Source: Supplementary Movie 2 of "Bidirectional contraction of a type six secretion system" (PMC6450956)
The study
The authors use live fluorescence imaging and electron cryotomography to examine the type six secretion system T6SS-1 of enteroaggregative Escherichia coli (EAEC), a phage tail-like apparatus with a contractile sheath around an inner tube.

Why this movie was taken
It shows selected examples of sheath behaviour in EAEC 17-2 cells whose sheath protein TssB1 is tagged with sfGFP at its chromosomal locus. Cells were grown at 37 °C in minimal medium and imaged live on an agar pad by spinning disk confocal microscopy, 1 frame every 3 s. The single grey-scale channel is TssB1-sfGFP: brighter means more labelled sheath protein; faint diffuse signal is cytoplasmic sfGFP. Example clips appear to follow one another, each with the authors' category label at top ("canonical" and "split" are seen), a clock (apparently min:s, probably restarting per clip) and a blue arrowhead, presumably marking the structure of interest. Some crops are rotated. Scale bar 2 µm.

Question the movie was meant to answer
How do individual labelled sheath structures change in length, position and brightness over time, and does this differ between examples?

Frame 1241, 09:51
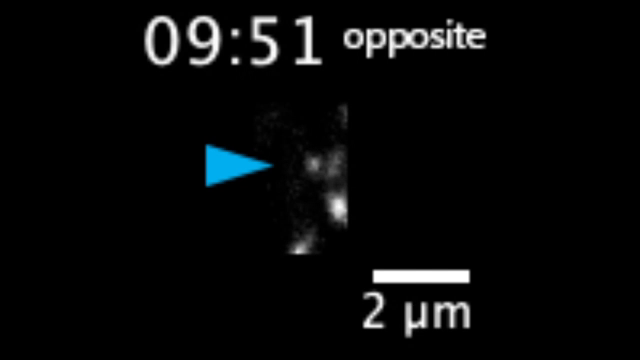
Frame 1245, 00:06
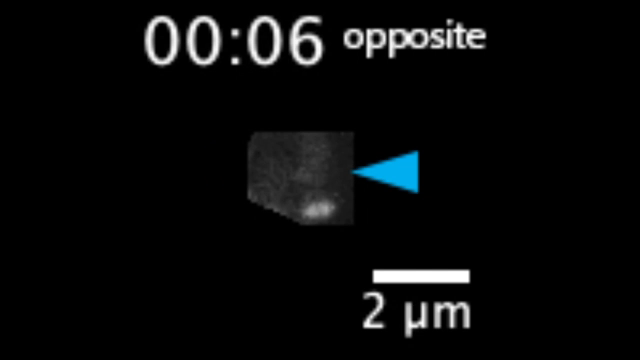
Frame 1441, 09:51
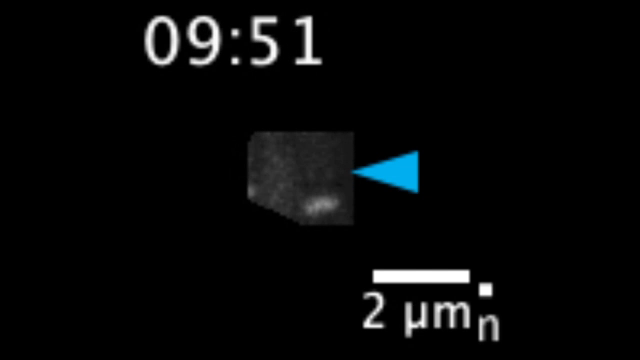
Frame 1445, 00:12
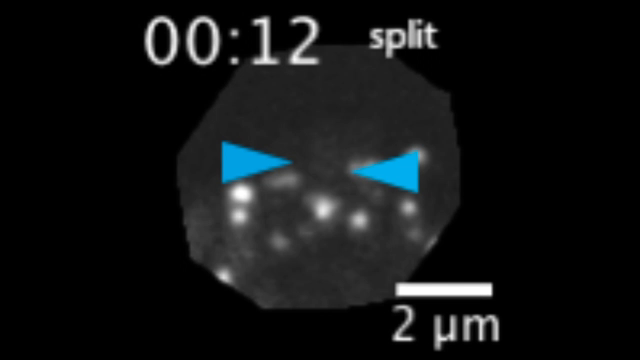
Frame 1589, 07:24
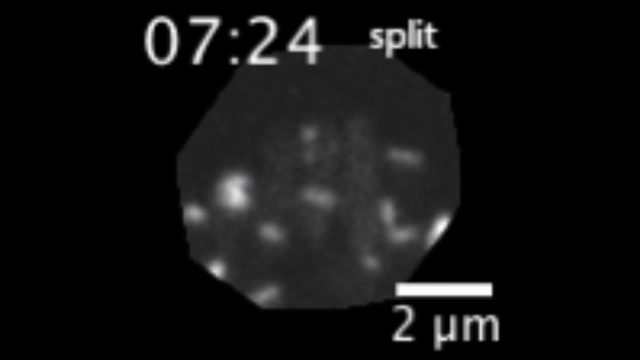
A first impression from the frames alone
A reversed contraction leaves a small TssB1 piece at the starting end, a form between 'opposite' and 'split'. Seen: the rod becomes a bright compact spot at the end it grew toward, while a small dim spot stays near the starting end for roughly 10-20 s. Inference: the sheath tore close to the baseplate instead of letting go cleanly. 'Opposite' and 'split' would then be one failure, a loss of sheath continuity while the distal end is held, differing only in break position. Clean 'opposite' events could leave stubs too small to see.

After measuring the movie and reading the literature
Some 'reversed' sheath contractions leave a start-end piece
In 2 of 8 marked events labelled 'opposite', where a bacterial secretion sheath collapses toward its far end, some labelled protein stayed at the end where the sheath began, so those events resemble very unequal versions of the authors' 'split' events; why is untested.

A type six sheath grows from a baseplate on one side of the cell and normally collapses back toward it. In this E. coli the authors found that a third of contractions differ: the sheath collapses toward its far end ('opposite') or breaks and collapses both ways ('split'). Does one 'opposite' example leave a piece at its starting end?

It does. What cannot be tested here is why: no baseplate or distal label is present, and the survey below could not show a continuum of break positions.

In the sixth clip the sheath starts at the left, grows right and stays still for minutes. When it fires, a bright spot forms at the right and a separate dim spot remains at the left in two sampled frames, holding 0.16-0.21 of the signal. Total fluorescence is conserved and nothing was there before assembly, so the piece most likely belonged to this sheath. It is gone within 27 s.

This is a minority pattern: 2 of 8 marked 'opposite' events. Five other clips in Movie 2 and one event in Movie 1 show no separable spot, although sampling at 9-12 s could miss brief ones. The second positive is the authors' only 'opposite' spheroplast. There the spot sits where assembly began, was absent before, and lasts at least 264 s. This much longer life means it may be a different object. The spheroplast labelled 'split' looks similar, with roughly a quarter at the start. The labels therefore separate two similar-looking outcomes, one example each.

In Movie 1, 17 of 55 contractions were called two-piece. After removing five weak calls, 12 remain, with minor fractions 0.19-0.49. Clear unequal splits exist (events 23, 24, 50), but polarity is mostly unknown and no reliable call falls below 0.19. Whether 'opposite' and 'split' merge is open.

The best reading is an unequal split: most of the sheath collapses onto the held distal end and a short remnant stays at the start. Tearing near the baseplate is untested. Triggering at both ends, close to the authors' model of a distal alternative baseplate, would look the same.

The source paper already contains this kind of event and pictures an unequal split. A 2019 study mentions partial or full distal contraction, and breakage or detachment in tagA mutants. What is left as new is a start-end remnant in some events labelled 'opposite'. Fig. 5 and Supplementary Fig. 2 were not opened. Scoring fragment ratios in polarised events with a baseplate label would settle it.

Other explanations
1. A short proximal fragment contracted by triggering at the proximal end at the same time as the distal end (about 40%; same picture, different cause from tearing). For: fits the authors' definition of split; short-lived in clip 6. Against: nothing decisive; untested.
2. New sheath starting on the same baseplate, or a baseplate-bound TssB1 focus (about 10% in clip 6, more likely in the spheroplast). For: same place; the spheroplast spot lasts at least 264 s. Against: it is present right at contraction, in clip 6 fades instead of growing, and total signal is conserved.
3. Debris from the contracted spot (about 8%). For: clip 4 sheds such a piece. Against: here it is at the starting end in the first sampled frame, with the main spot at full brightness; the 9 s step leaves room.
4. Neighbour's sheath or debris (about 7%). For: a neighbour's sheath end lay about 0.2 µm away and contracted about 45 s earlier. Against: that signal moved left and was gone by 1390.
5. Noise or compression (under 2%). Against: two separate frames, same place, amplitude about 18 times the fit residual.

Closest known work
Nearest: PMC6450956, the source paper (text passages, Fig. 1, Fig. 7, Supplementary Fig. 1 opened). Same events; classes opposite and split kept separate; an unequal split pictured without comment. Left as new: a start-end remnant in 2 of 8 events labelled 'opposite'. Next: PMC6745524 (opened by keyword, EMBO J 2019): says E. coli TagA is needed for contraction of 'a part or the full-length sheath toward the distal end', cites Santin 2018 for bent and breaking sheaths without tagA, and shows V. cholerae tagA-mutant sheaths detaching from the membrane anchor without immediate contraction. It differs in being detachment or breakage in mutants, not a start-end remnant with distal collapse. PMC7545191 (opened by keyword): nothing on split or reversed contraction in the passages returned. PMC7896307 and PMC5511345: seen only as search results. Santin 2018 not read.

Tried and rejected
Neighbour debris, new assembly, shed debris and noise were examined. Fitted fractions in the five other opposite clips (up to 0.18) were read as leakage, because the second Gaussian sat beside the main spot. Canonical clips as a distal-end control gave 0.015-0.13, also leakage; the rod limits of can2 and can3 were misjudged, so they carry little weight. Movie 1 survey null: without quality control the two-spot rule fires on 19 of 81 pre-contraction pairs, largely cluttered structures by eye; one of the 17 calls overlaps. The null was not rerun with quality control. The idea that break positions form a continuum down to the 'opposite' remnant was dropped as a result, since the calls below 0.19 are doubtful. No test of one class against two was made. Frames such as 1391-1392 were not available.

